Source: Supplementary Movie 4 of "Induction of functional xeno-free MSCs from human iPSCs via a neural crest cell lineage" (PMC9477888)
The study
The authors make mesenchymal stromal cells from human iPSCs by way of neural crest cells, without animal-derived components, and test them in mouse bone and skeletal muscle injury models. They also use a culture assay to ask how conditioned medium and individual proteins affect mouse muscle cells.

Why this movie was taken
It is one of four movies comparing culture media. Primary myoblasts from newborn C57BL/6 mice were plated on Matrigel and kept for 3 days in differentiation medium (high-glucose DMEM with 5% horse serum, used for myotube differentiation) with recombinant human peroxidasin (PXDN, 0.5 µM). The other movies show proliferation medium, differentiation medium alone, and stromal-cell-conditioned differentiation medium. Single panel, greyscale phase contrast; no fluorescent marker. 200 frames, 500 by 375 pixels; no clock or scale bar is seen in the first and last frames, and the frame interval and scale are not stated. The authors measured movement in such recordings with an ImageJ plugin (TPIV).

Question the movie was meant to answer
Do cells cultured in this condition move during the recording, and if so which ones, how and how often?

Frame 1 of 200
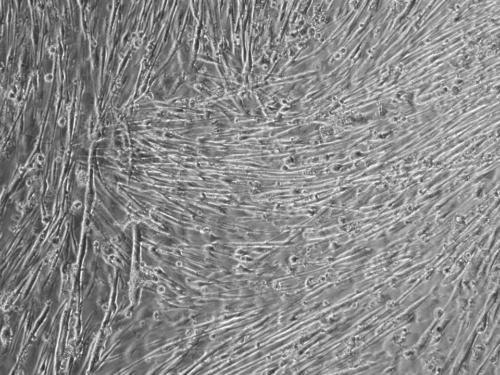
These mouse myoblasts have spent three days under low-serum conditions that push them out of the cell cycle, and they have become a dense sheet of long, thin, aligned cells. In muscle cultures generally, such cells fuse into multinucleated myotubes and assemble sarcomeres. Once excitation is coupled to calcium release from the sarcoplasmic reticulum, myotubes can twitch spontaneously. Contraction therefore serves as a functional readout of maturity, beyond shape alone.

The added peroxidasin is a secreted haem peroxidase known to cross-link collagen IV in basement membranes. Matrigel contains collagen IV, so the protein might act by strengthening the cells' anchorage, but this movie alone cannot test that.

Differentiation looks well advanced. The cells form locally parallel domains that curve into one another and meet at disordered junctions, as crowded spindle-shaped cells do when they align with their neighbours. Several longer, thicker processes, clearest in the steep bundles beside the central horizontal domain, are probably myotubes; without a nuclear or myosin marker, fusion is not proven. Scattered round, refractile bodies are probably loosely attached or dying cells.

One still frame cannot show contraction. The test is whether fibres shorten and recoil repeatedly, and whether neighbours twitch together or are merely pulled along.

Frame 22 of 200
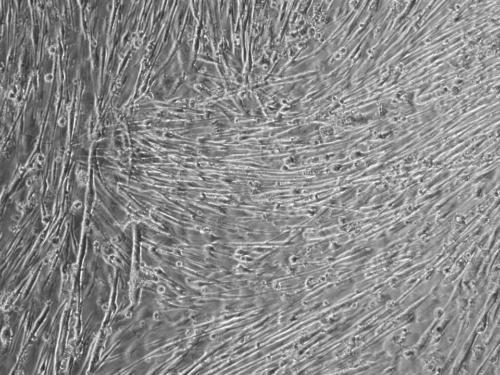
The sheet stays mechanically quiet at this sampling: no fibre clearly shortens and recoils. The thick, probable myotubes beside the central domain keep their length and course, and the rounded cells near them hold their positions. Had a neighbouring myotube pulled strongly, these loosely attached cells should have been dragged along and then released.

Within the central domain, a small granular cell or cluster changes slightly in sharpness, but without a directed displacement that adjacent fibres share, so I would not call it a twitch.

The quiet has several possible causes. The myotubes may be resting between spontaneous calcium releases, may not yet have functional excitation-contraction coupling, or may be contracting too weakly to deform a crowded, adherent layer. Brief twitches could also fall between the frames compared here. With the frame interval unknown, this stretch neither shows that the cells cannot contract nor reveals an effect of peroxidasin.

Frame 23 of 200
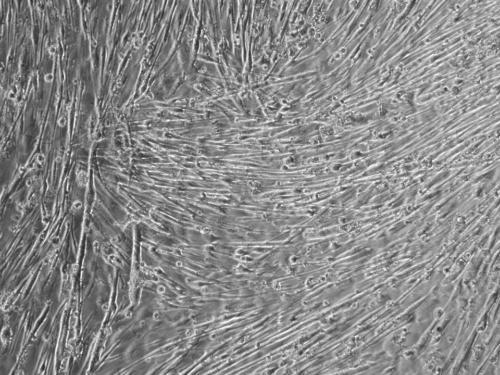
The cells make their first contraction here, and it involves much more than the central domain. Within one frame step the central fibres are drawn toward the inner side of their bend, and strands near the curved end slide along their axis by roughly a quarter of a thin fibre's width. Neighbouring strands slide the opposite way, so this is internal shortening rather than drift of the stage.

The longer steep myotube contracts as well: its upper part moves down and its lower part moves up, so the segment between them shortens, which a pull from one end could not produce. Bundles running diagonally beneath the central domain and at its far side also jerk. The shorter, blunt-ended myotube, the cells left of the steep bundles and much of the radiating group above stay still.

Such speed fits calcium-triggered actomyosin shortening, not crawling. In cultured rat myotubes, spontaneous action potentials occur almost together across a field 0.8 mm wide, through long branched myotubes or electrical coupling (PMC5095645); either could explain this shared onset. Some cells are probably only dragged.

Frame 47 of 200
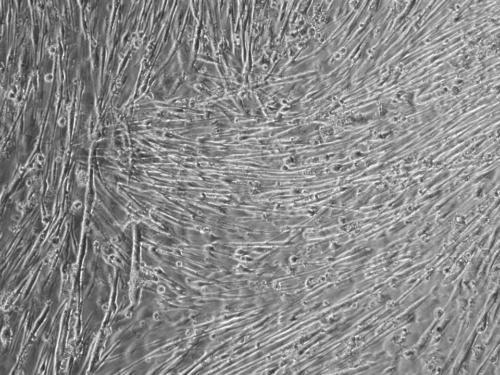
The contractile cells relax, then fire again twice in quick succession before coming to rest. After the frame 23 contraction the central fibres return to their resting positions by about frame 29, completing a true twitch. At frame 32 the same fibres, the long steep myotube and the outlying bundles shorten again. They have let go only partly by frame 35 when a second stroke begins at frame 36, and by frame 37 the central fibres are displaced about a fifth further than in the stroke before. All are back at rest by about frame 44.

The larger second stroke looks like summation: calcium from the first release was probably not yet cleared and elastic slack already taken up, so the next release pulled further.

The diagonal bundle beneath the central domain does not join the second stroke. It simply goes on relaxing while its neighbours shorten, so it is probably a separate contractile unit that was refractory or not excited. That argues against one myotube dragging the whole sheet.

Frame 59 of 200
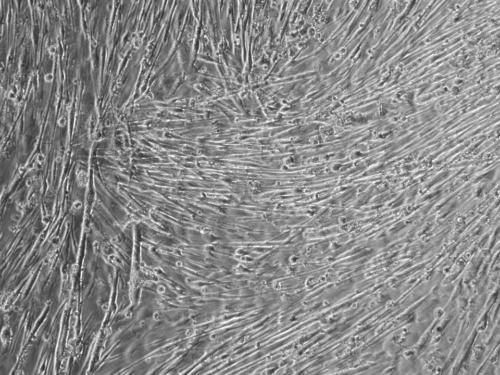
The cells contract again at frame 58, after about fifteen frames of complete rest, and are at full shortening by frame 59. The central fibres move in the same directions as before, drawn inward across their bend and along their axis toward the curved end. The long steep myotube shortens with them, and the diagonal and far bundles join in. The shorter, blunt-ended myotube again stays still.

Repeating the same pattern of displacement at nearly the same size suggests an all-or-none trigger that recruits the same connected group each time, as a propagating action potential would.

Frame 58 catches the stroke partly developed. The central fibres have covered about three quarters of their travel while the long myotube has covered about half, so the thick myotube does not lead this one. The diagonal bundle, which skipped the last stroke, responds here, so its earlier failure was temporary.

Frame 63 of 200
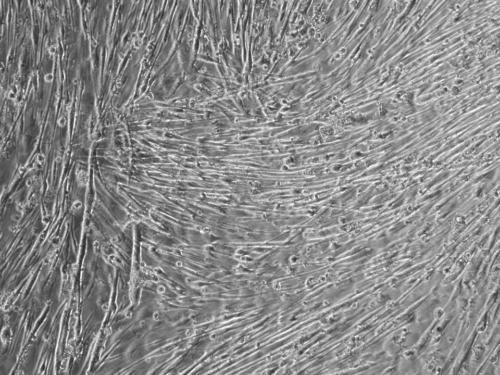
The cells relax from the frame 59 contraction. The central fibres hold most of their displacement through frame 60, fall to about half at frame 61, and have recovered roughly nine tenths of it by frame 63. The long steep myotube lengthens again in step, while fibres at the far corner of the sheet let go about a frame later.

Shortening took one or two frames and recovery takes about four, the asymmetry expected of a twitch. Calcium release and cross-bridge attachment are fast; relaxation waits for the sarcoplasmic reticulum to pump calcium back and for myosin to detach. Stretched matrix and neighbouring cells probably supply the restoring force, since fibres return along the path they took.

The slower recovery at the far corner may reflect slower calcium uptake there or softer surroundings; the frames cannot separate these. No further stroke interrupts this relaxation.

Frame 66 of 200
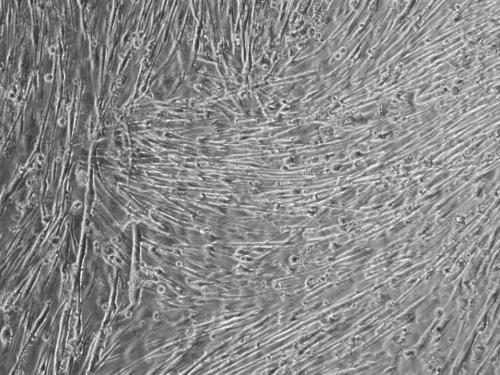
The cells complete their relaxation and rest. The last remnant of displacement in the central fibres and far-corner bundle decays over these frames, and by frame 66 the fibres, the granular cluster and the long steep myotube lie very close to their earlier resting positions.

Recovery is nearly complete, so the contraction left little lasting slippage between cells or in their anchorage. The contractile cells are probably repolarised with calcium stored again in the sarcoplasmic reticulum, ready for another release. The faint changes in fibre sharpness here involve no shared displacement and need no contractile explanation.

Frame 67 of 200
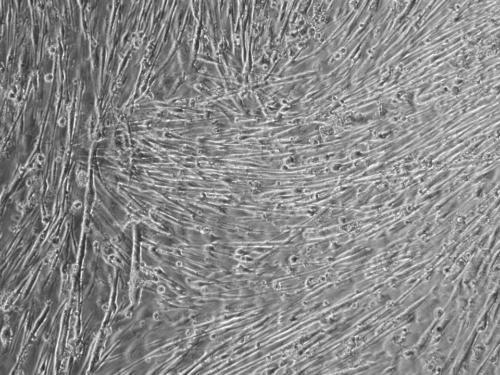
The cells contract again, nine frames after the last stroke began. In a single frame step the central fibres complete almost their whole movement, inward across the bend and toward the curved end, and the long steep myotube shortens at the same time. The diagonal, far-corner and uppermost bundles jerk with them. The shorter, blunt-ended myotube stays still, as do the cells to the left of the steep bundles, so the dish has not moved.

The same group of cells has responded each time with a similar pattern, which fits one excitable network rather than unrelated single cells firing by chance. Shared branches, incomplete fusion or electrical coupling between myotubes could connect them; mechanical pulling alone would not readily make the long myotube shorten from both ends.

The gaps between strokes vary, so these cells fire irregularly and show no steady pacemaker.

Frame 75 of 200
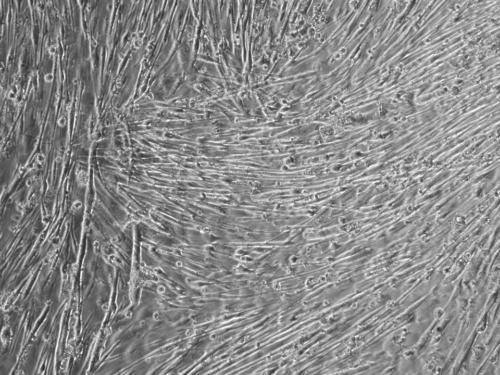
The cells hold the frame 67 contraction briefly and then relax. The central fibres are fully displaced through frames 68 and 69, fall to under two thirds by frame 70 and to under a third by frame 71, and are close to rest by frame 75. The change between frames 70 and 71 is therefore the return stroke, as the fibres slide back toward the steep myotubes. The long steep myotube lengthens again over the same frames, and the far-corner fibres again let go later.

The brief hold followed by gradual recovery matches the earlier twitches. Force probably persists while calcium stays raised, then falls as it is pumped back into the sarcoplasmic reticulum. No second stroke is added, so nothing sums this time.

The fibres settle very near their starting position, with no sign of maintained tension.

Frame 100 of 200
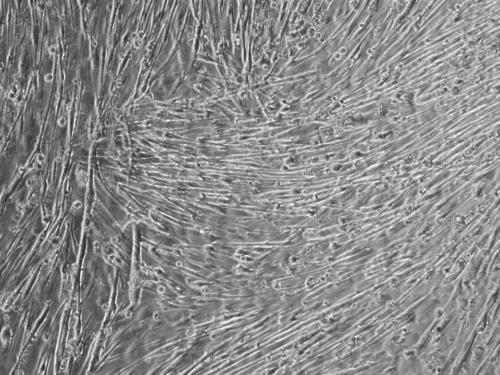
The sheet is at rest throughout this stretch, with no contraction in any frame. The central fibres, the long steep myotube and the outlying bundles that twitched earlier all hold their resting positions, and no region moves alone.

The silence follows contractions that came as little as nine frames apart, so it is a pause in firing rather than an inability to contract. The cells may be less excitable for a time, or the spontaneous depolarisations that trigger the network may simply be irregular. All the contractile regions fall quiet together, which again suggests a shared trigger.

No migration or progressive tightening is visible across the sheet. Only the small cells at the blunt end of the shorter steep myotube have crept slightly since the start, far more slowly than any twitch. Contraction therefore leaves the layer's arrangement intact.

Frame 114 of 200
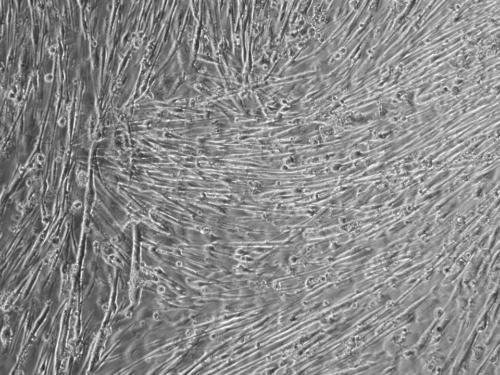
The cells break a long rest and contract at frames 113–114, about 46 frames after the previous stroke began. Frame 113 catches the start. The long steep myotube and the end of the central domain that fans out beside it have covered about half or more of their travel, the fibres toward the curved end about a quarter, and the diagonal and far-corner bundles almost none. By frame 114 all are strongly displaced.

Excitation, or at least movement, therefore seems to begin near the long myotube and reach the distant bundles within about one frame. An action potential spreading through connected myotubes would do this; mechanical pulling across the sheet could contribute to the delay.

The size of the contraction is about the same as before the pause, so the rest has neither weakened nor strengthened it. The shorter, blunt-ended myotube beside the fan remains still.

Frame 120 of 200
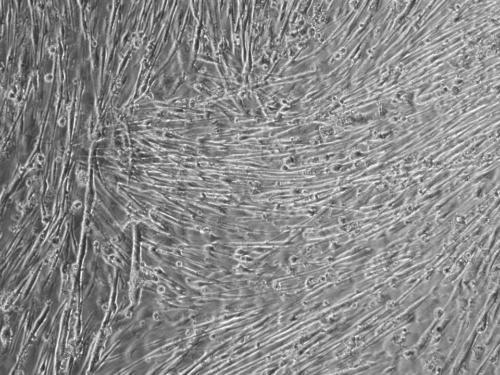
The cells relax completely from the frame 114 contraction. The central fibres stay fully displaced at frame 115, recover over frames 116–118 and are back at their resting positions by about frame 119. The long steep myotube returns over the same frames; the far-corner and diagonal bundles finish last.

The cycle of shortening and recoil is complete, as a twitch requires: calcium is pumped back, myosin releases actin, and the stretched matrix and neighbours restore the fibres. The time course matches the earlier twitches, so the long pause did not slow calcium removal noticeably.

The wedge-shaped cell tip and short bright segments beside the shorter steep myotube hardly move during the stroke. They lie where the contracting fan gives way to quiet cells, and firm attachment there probably stops the force from spreading further.

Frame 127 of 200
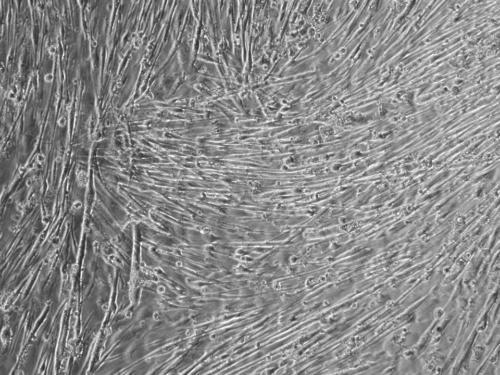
The cells rest until frame 125 and then contract at frames 126–127. The central fibres are drawn inward across their bend, and the granular cluster among them is carried along the fibre axis, away from the steep myotubes and toward the curved end. Nothing moves at frame 121; the cluster keeps its resting place until the stroke begins.

Frame 126 again catches the stroke half formed. The long steep myotube and the fan beside it have covered about 60–75% of their travel, and the diagonal bundle well under half. As in the last contraction, movement starts sooner near the long myotube, although the lead over the central fibres is smaller this time.

The cluster is probably a passive passenger stuck to contracting fibres, useful as a marker of their pull. The wedge-shaped tip and the shorter myotube stay still.

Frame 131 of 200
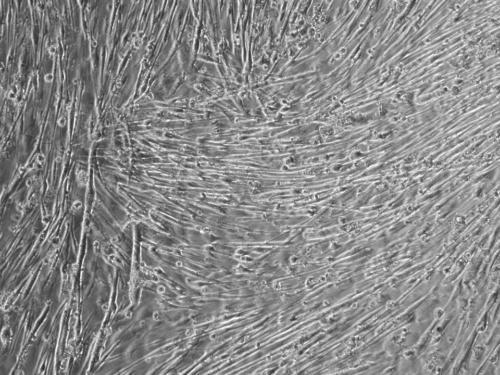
The cells relax from the frame 127 contraction. The granular cluster, carried toward the curved end, has moved part of the way back by frame 128 and is at its resting place by frame 131. The central fibres and the long steep myotube recover over the same frames, while the diagonal and far-corner bundles keep a small remnant of displacement a little longer.

The cluster's return along the same line shows elastic recoil: contraction stretched the attachments around it without breaking them or letting cells slip past one another. Recovery again takes about four frames and is smooth, with no second stroke added.

Calcium reuptake probably sets this pace, though stiffness of the surrounding layer must shape it too. The lag at the far corner has now appeared in several twitches, so it is a stable property of that bundle rather than chance.

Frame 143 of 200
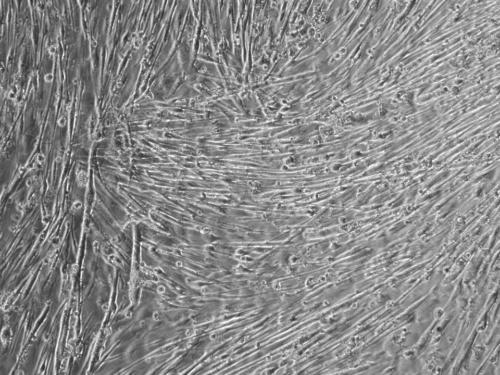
The cells rest until about frame 140 and then contract again. The long steep myotube shows the first slight movement at frame 141, while the central fibres are still at rest. By frame 142 both have covered most of their travel, and they are fully displaced at frame 143. The diagonal, far-corner and uppermost bundles move with them.

The early movement of the long myotube fits excitation starting in or near it, as seems to have happened in the two previous contractions. In the contraction at frames 58–59 it did not lead, so it is not a fixed pacemaker.

The pull has the same pattern as before: the bundle is drawn toward the inside of its bend, and some strands slide toward the curved end while neighbours slide back. A curved bundle tightening between firm anchorage should do this. The shorter, blunt-ended myotube still takes no part.

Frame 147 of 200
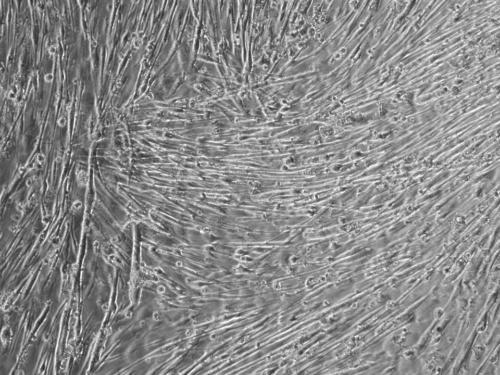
The cells relax from the frame 143 contraction and are nearly at rest by frame 147. The central fibres remain fully displaced at frame 144, fall to about half at frame 145, and have lost most of the remainder by frame 146. The long steep myotube recovers a little sooner and the far-corner bundle later. The dark cells and granular cluster ride back with the fibres around them.

This return stroke completes another twitch. Its hold and recovery resemble the earlier ones, so the machinery that clears calcium and lets cross-bridges detach is working repeatably. Functional excitation–contraction coupling and working sarcomeres are therefore probable in at least some of these cells, although neither is labelled.

The displaced cells come back close to where they began, so adhesion to Matrigel and neighbours withstands the repeated loading.

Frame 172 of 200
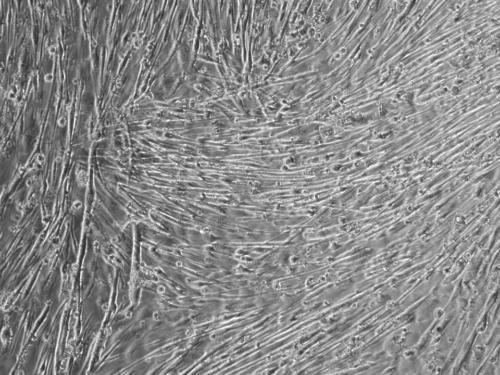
The cells contract once more in this stretch, at frames 159–160, and rest before and after. The central fibres, the long steep myotube and the outlying bundles make the same pattern of movement as before, then recover by about frame 165.

The onset differs from the two or three contractions before it. At frame 159 the central fibres toward the curved end have covered about 60% of their travel and the long myotube rather less, so the long myotube does not lead. The first movement can therefore begin in different places, as expected if several connected myotubes can each trigger the group.

This stroke began 17 frames after the last, following gaps of 16 and 13, so firing was fairly even for a while. The frames to 172 are quiet. The shorter, blunt-ended myotube remains still throughout, and the layer returns to its earlier arrangement.

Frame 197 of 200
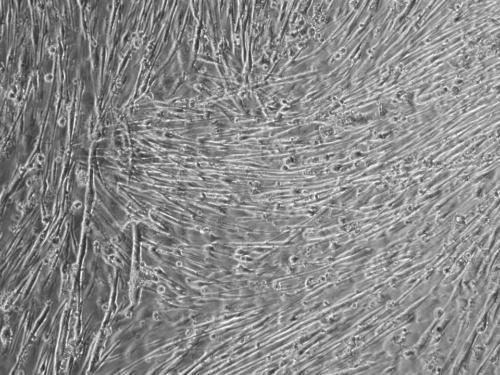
The sheet stays at rest through this whole interval, with no contraction in any frame. The central fibres, the long steep myotube and the bundles that twitched with them keep their resting positions, and the granular cluster does not move along the fibres.

The pause resembles the long one between frames 75 and 112 and ends a run of three fairly evenly spaced gaps. The cells have already shown repeated, complete twitches, so silence now more likely means no trigger than immature or failing sarcomeres. Bouts separated by pauses would fit membranes that drift in and out of excitability, but no voltage or calcium signal is available to test this.

Only slow change remains: the wedge-shaped tip and small cells at the blunt end of the shorter steep myotube creep slightly, by much less than a twitch displaces the central fibres.

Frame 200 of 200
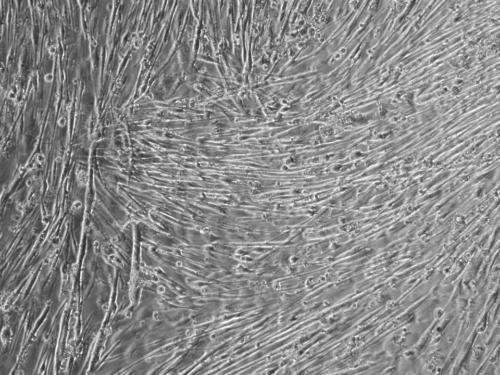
The sheet ends the recording at rest, having been quiet since about frame 165. The central fibres, the curved fibre below them and the long steep myotube lie very close to where they started, so the contractions were reversible and left no lasting tightening.

The cells have made nine contractile strokes in 200 frames, beginning at frames 23, 32, 36, 58, 67, 113, 126, 142 and 159. Gaps between onsets range from 4 to 46 frames, so this is irregular spontaneous twitching rather than a rhythm. The rate per second is unknown because the frame interval is not stated.

The long steep myotube shortens, and the central fibres and outlying bundles move with it; the shorter myotube, the left-hand cells and much of the radiating group do not. Thick shape alone therefore does not predict activity. Whether peroxidasin increases twitching depends on comparison with differentiation medium alone.

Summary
Mouse myoblasts in differentiation medium with peroxidasin form a crowded sheet of long, aligned cells, and some of them twitch spontaneously. Nine brief strokes begin at frames 23, 32, 36, 58, 67, 113, 126, 142 and 159, with rest between them except for the stroke at frame 36, which adds to an unfinished one. Each develops in one or two frames and relaxes over about four to six, the course expected of calcium release, actomyosin shortening and calcium reuptake, although calcium is not imaged. The fibres return almost exactly to their resting positions. Apart from slow creep of a few small cells at the blunt end of the shorter steep myotube, the sheet neither crawls nor rearranges.

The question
Yes, cells move. The curved central bundle is drawn toward the inside of its bend and some strands slide along their axis, by up to about a third of a thin fibre's width. The long steep myotube shortens from both sides toward one segment, by roughly 2–3% locally, so it probably generates force itself. Diagonal, far-corner and uppermost bundles twitch almost together with it, within about one frame. The shorter steep myotube, the left-hand cells and much of the radiating group stay still; attached round cells and debris may be carried passively. Gaps between onsets range from 4 to 46 frames, so twitching is irregular, and the unknown frame interval prevents a rate per second.

In the companion movies, neither proliferation medium nor differentiation medium alone shows a twitch in 200 frames, whereas stromal-cell-conditioned medium gives much more frequent contraction. This fits peroxidasin promoting contractile maturation, but one field per condition cannot establish it.

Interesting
The long myotube moves early in the contractions at frames 113 and 141, and slightly so at 126, but not at 58 or 159. Several connected myotubes may each trigger the group. In rat myotube cultures, near-synchronous firing is attributed to long branched myotubes or electrical coupling (PMC5095645). Confidence is moderate; faster calcium or voltage imaging with a gap-junction blocker would test it.

The diagonal bundle skips the second of the paired strokes while the central fibres sum to a larger displacement. It may have a longer refractory period, so it is probably a separate contractile unit. Confidence is moderate, from one paired stroke; paired electrical pulses at varied spacing would test it.

Contraction spans domains that meet almost head-on, yet the shorter, thick myotube at that junction is silent. It may be unconnected, immature or unfused. Confidence is low; staining nuclei, myosin and alpha-actinin in the same cells after recording would distinguish these.

